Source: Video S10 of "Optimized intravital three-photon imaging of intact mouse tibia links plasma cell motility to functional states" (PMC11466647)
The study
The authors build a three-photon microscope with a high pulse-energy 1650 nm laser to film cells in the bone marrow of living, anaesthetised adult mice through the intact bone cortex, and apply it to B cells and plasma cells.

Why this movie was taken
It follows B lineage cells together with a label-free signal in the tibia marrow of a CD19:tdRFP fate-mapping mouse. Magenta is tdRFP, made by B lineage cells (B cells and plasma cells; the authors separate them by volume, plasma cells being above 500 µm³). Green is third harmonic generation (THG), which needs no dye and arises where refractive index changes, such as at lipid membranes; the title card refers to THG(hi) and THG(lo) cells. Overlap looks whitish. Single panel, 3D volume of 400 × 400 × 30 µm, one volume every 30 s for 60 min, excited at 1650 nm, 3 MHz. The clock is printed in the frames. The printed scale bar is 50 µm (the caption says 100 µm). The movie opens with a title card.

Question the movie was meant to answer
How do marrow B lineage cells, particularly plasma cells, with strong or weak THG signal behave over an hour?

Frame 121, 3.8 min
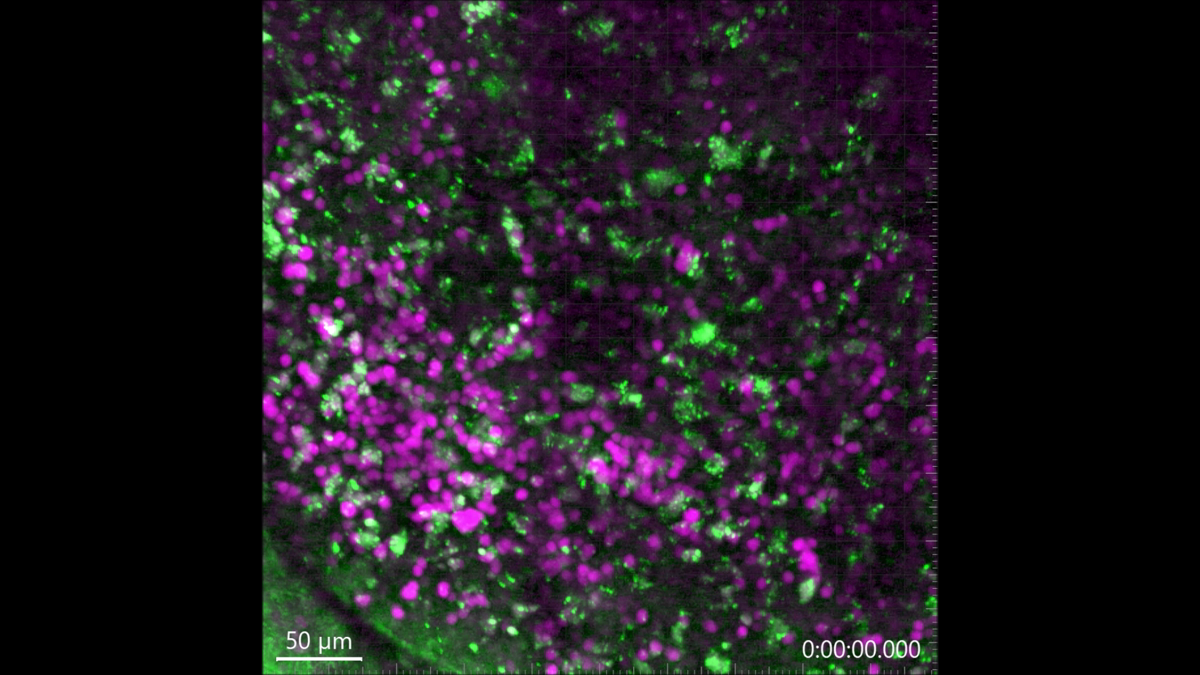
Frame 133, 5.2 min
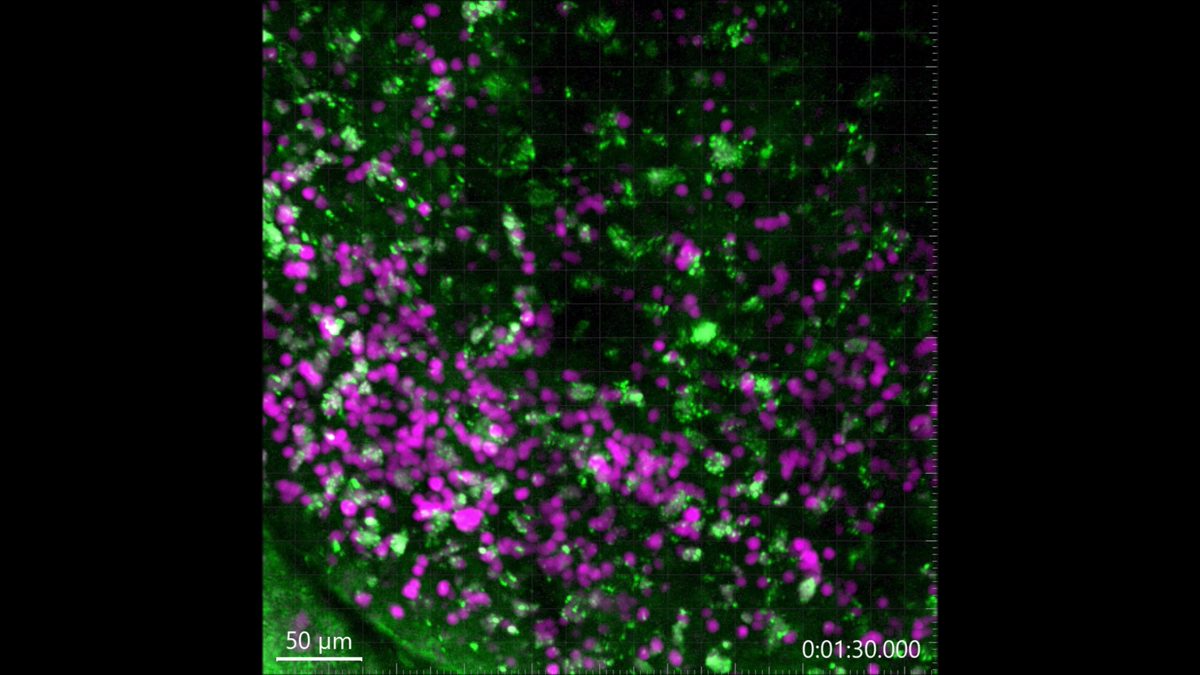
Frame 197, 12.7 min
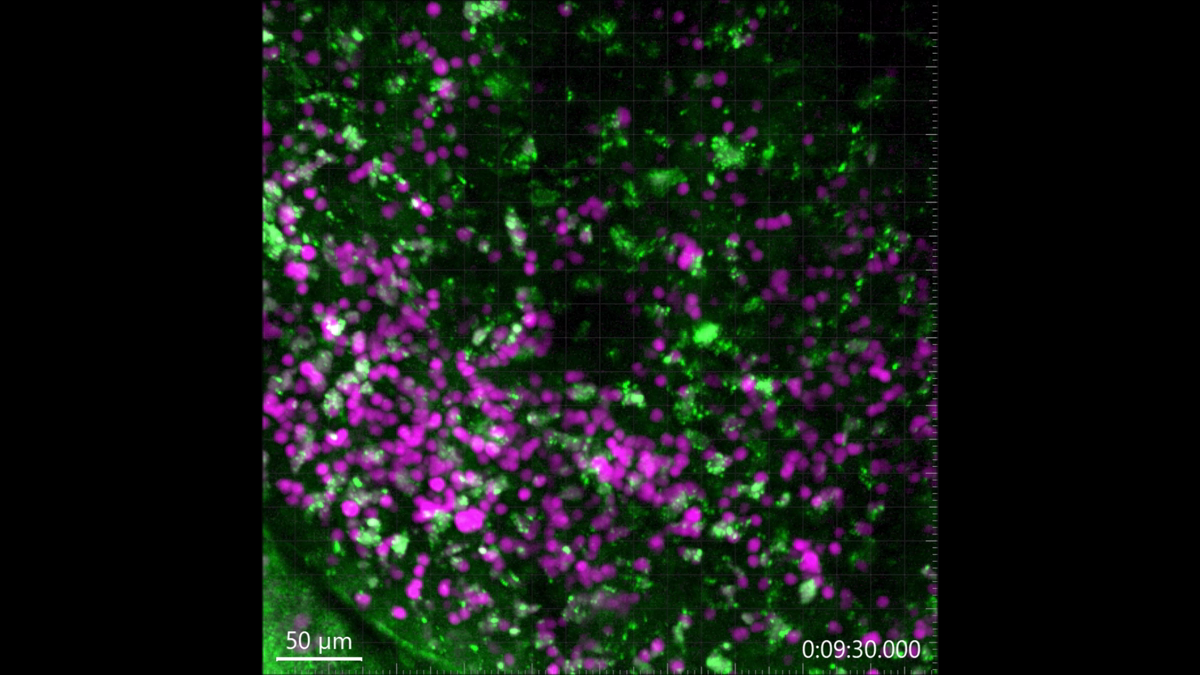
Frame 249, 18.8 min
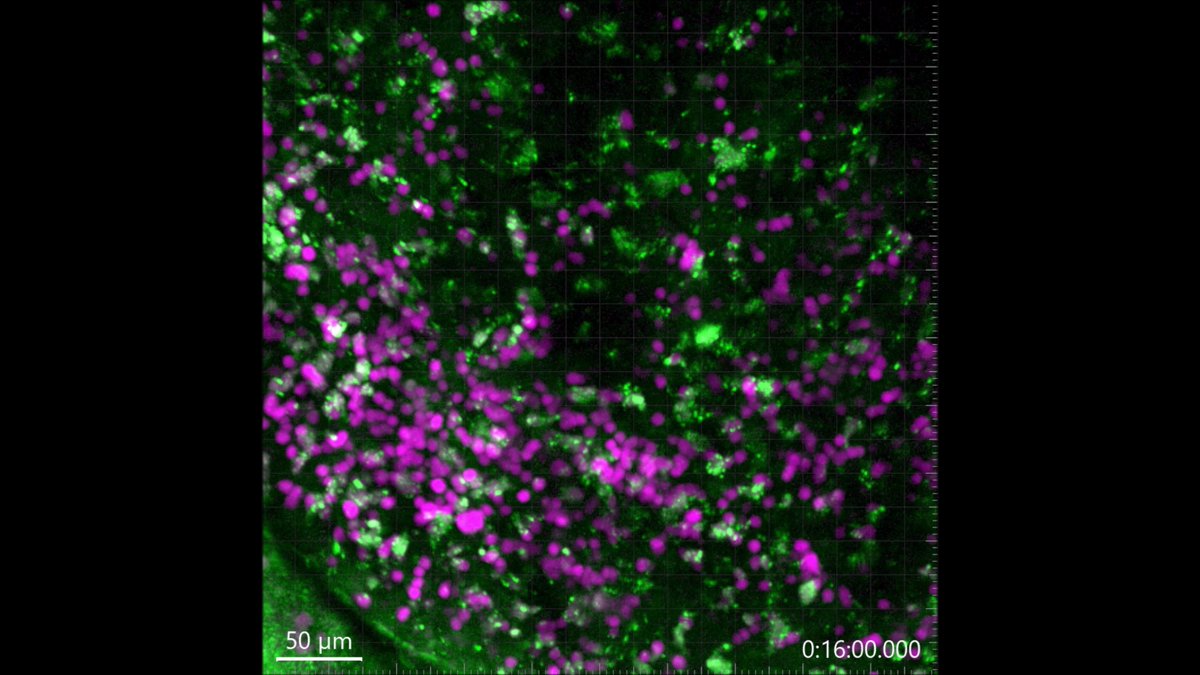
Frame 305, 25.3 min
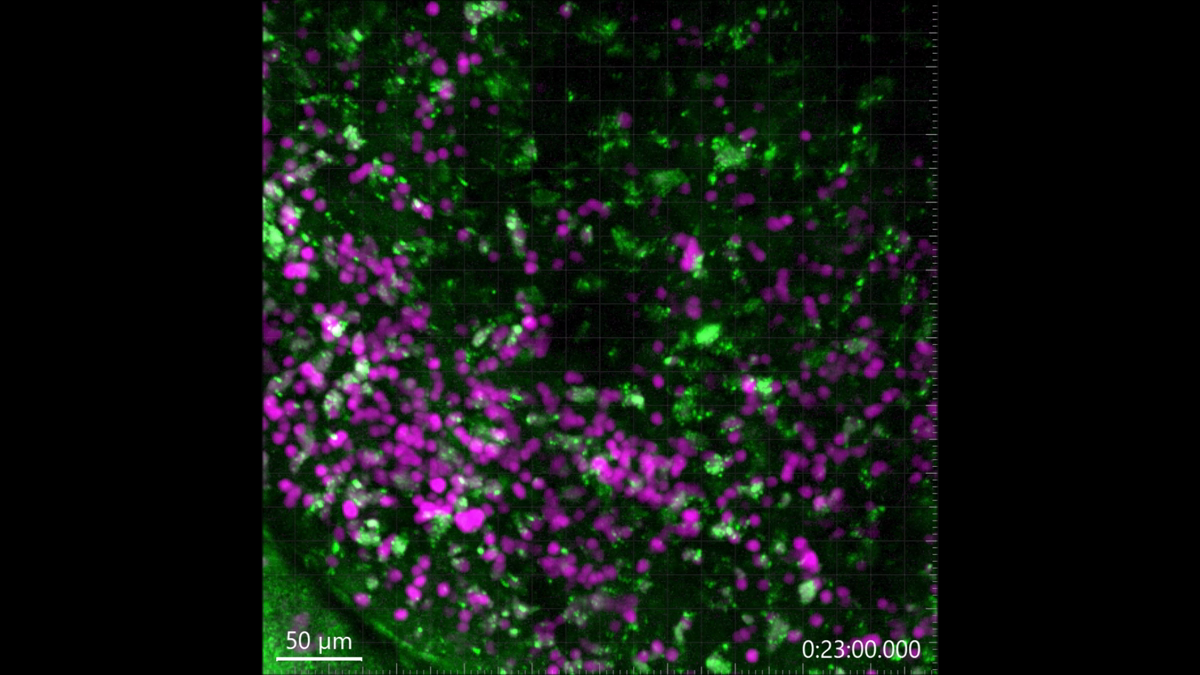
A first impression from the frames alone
Intermediate cells with diffuse tdRFP and THG together concentrate in the dense zone, while THG-only cells dominate the sparse marrow. Seen: besides tdRFP-bright THG(lo) cells and THG-only granular cells, many cell-sized bodies carry weak to moderate signal in both channels with a whitish, fairly even look, and they keep it for the hour. They are common among crowded B lineage cells. The brightest isolated THG cell in the sparse marrow carries little tdRFP, so simple bleed-through of strong THG does not explain the class. Inference: these may be true THG(hi) B lineage cells, autofluorescent myeloid cells, or phagocytes that have ingested tdRFP material from dying B lineage cells. B lineage cell death and clearance by marrow macrophages are known from other work. Chance stacking in a crowded volume is the main alternative.

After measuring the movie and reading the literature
Marrow cells glowing in two channels near bone
In one movie, bodies carrying both the B lineage dye and the label-free membrane signal are somewhat commoner than chance overlap gives, but their build-up near bone mostly follows how many dyed cells are there, and only a minority can be told individually from stacked cells.

What cannot be decided comes first. The movie is a projection of a 30 um volume from one mouse, without a reporter-negative or myeloid control, so neither 3D stacking nor cell identity can be tested. Persistence and bleaching, which I could test, gave no support for true co-labelling.

What is seen: among 200 THG bodies, 116 have a whitish tdRFP/THG ratio, visible as cell-sized, nearly stationary bodies from start to end; 104 of 123 whitish at the start remain so, but equally red footprints elsewhere are just as steady.

Is this more than chance? As a population, yes. Double-signal area in the dense third is 0.149 against 0.092±0.005 with shifted channels, with an excess at all five times. tdRFP peaks lie on THG bodies in 17-30% of cases against 11-20% by chance, with a surplus of about 5-13 points in every zone. Body by body the evidence is thinner: red follows THG texture beyond the body's own null in 28 of 98, or 19 of 98 after removing body shape, with 4.9 expected. The slope then falls to 0.17, close to 0.10 in THG-only bodies, so a small leak may explain much of this texture. The ratios of 0.4-1.5 themselves are far above the leak floor near 0.12.

Does it concentrate near bone? In raw appearance, yes: ratios below 0.3 are 78% of bodies in sparse marrow and 7% in dense marrow. But shifted footprints already go from 89% to 34%, fold overlap is not higher in the dense zone, and after a crosstalk allowance the dense excess is modest (mean rank 0.64, 0.5 expected). tdRFP-only cells also dim 1.9-fold towards the sparse side. Most of the zonation is abundance, stacking and some shading.

What are they? The source paper already reports THG(hi) B lineage cells, 34% of large and 21% of small tdRFP cells, slow when plasma cells; its S10 shows that stimulated B lineage cells can be THG(hi). That is the default. Red is dimmer than in tdRFP-only cells, and granular THG is seen in other leukocytes, so autofluorescent or tdRFP-laden myeloid cells stay possible; sessile phagocytes capturing B cell debris are known in lymph node, but no uptake was shown here.

No second movie opened carries both channels; Fig 6G shows overlap by eye.

Verdict: a class already in the paper, a zonation largely ordinary, identity open. The residue is methodological: THG(hi) counts in crowded marrow need a chance-overlap control, which the passages I read do not describe.

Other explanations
Chance stacking: for, shifting reproduces about 60% of dense overlap, persistence does not beat the null, and 70 of 98 whitish bodies do not individually exceed their texture null. Against, population excess at 5 of 5 times and in all zones. Sole cause 20%; major contributor 85%.
THG leak into red: bands 562±20 and 595±20 nm overlap as stated but THG falls at 550 nm. Floor ratio near 0.12; bright sparse bodies stay low (24/121, 38/149). It cannot give ratios of 0.4-1.5, but can explain much of the texture coupling. Sole cause of the class 5%.
tdRFP leak into THG: G/R in tdRFP-only pixels 0.13 at 5th centile, 0.23 median; cannot make granules at 120-160. 5%.
Shading or depth: tdRFP-only peaks fall 1.9-fold from dense to sparse, ratio in THG bodies fourfold. Sole cause of zonation 10%, contributor likely.
Autofluorescent myeloid cells: for, dim red, near-stationary; against, sparse-zone THG bodies lack it. 10-15%.
Phagocytes holding tdRFP: for, red scales with local tdRFP; against, stacking predicts the same and no engulfment was demonstrated. 10%.
Codec colour smear: possible part of the texture coupling, which appears in all classes; not of the ratios. 5%.

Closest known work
Nearest: PMC11466647 (source, opened), same movie and same tdRFP+ THG(hi) class. Left as new: only the measured chance-overlap level and the density dependence of the ratio, in one movie.
PMC5109028 (opened): THG granularity separates human blood neutrophils, monocytes and lymphocytes; strong granular THG is therefore not B lineage-specific; no marrow, no tdRFP.
PMC7614509 (opened): stationary tingible body macrophages capture apoptotic B cell fragments in lymph-node germinal centres; other organ, capture shown.
PMC2726631 (abstract only): macrophages take up labels from implanted stromal cells.
PMC9619110 (abstract only): autofluorescent phagocytic macrophages in skin.
PMC12686596 (abstract only): B lineage cells enriched near bone in young mice; matches the dense zone itself.

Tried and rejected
Texture slope as proof of co-signal: my first reading (0.35 vs 0.11, threefold) shrank to 0.17 vs 0.10 after body shape was removed, so it is withdrawn as the main evidence. Persistence: no better than matched footprints. Bleaching: red end/start 0.94 whitish, 0.91 tdRFP-only, 0.93 THG-only, inseparable. Co-movement: mostly drift at 55 min, under 3 px at 15 min. 2-min change coupling: same in all classes. Finest granule correlation 0.44: open to chroma compression. First density measure included the bodies' own red and was redone. One script failed on a library argument and was rewritten.

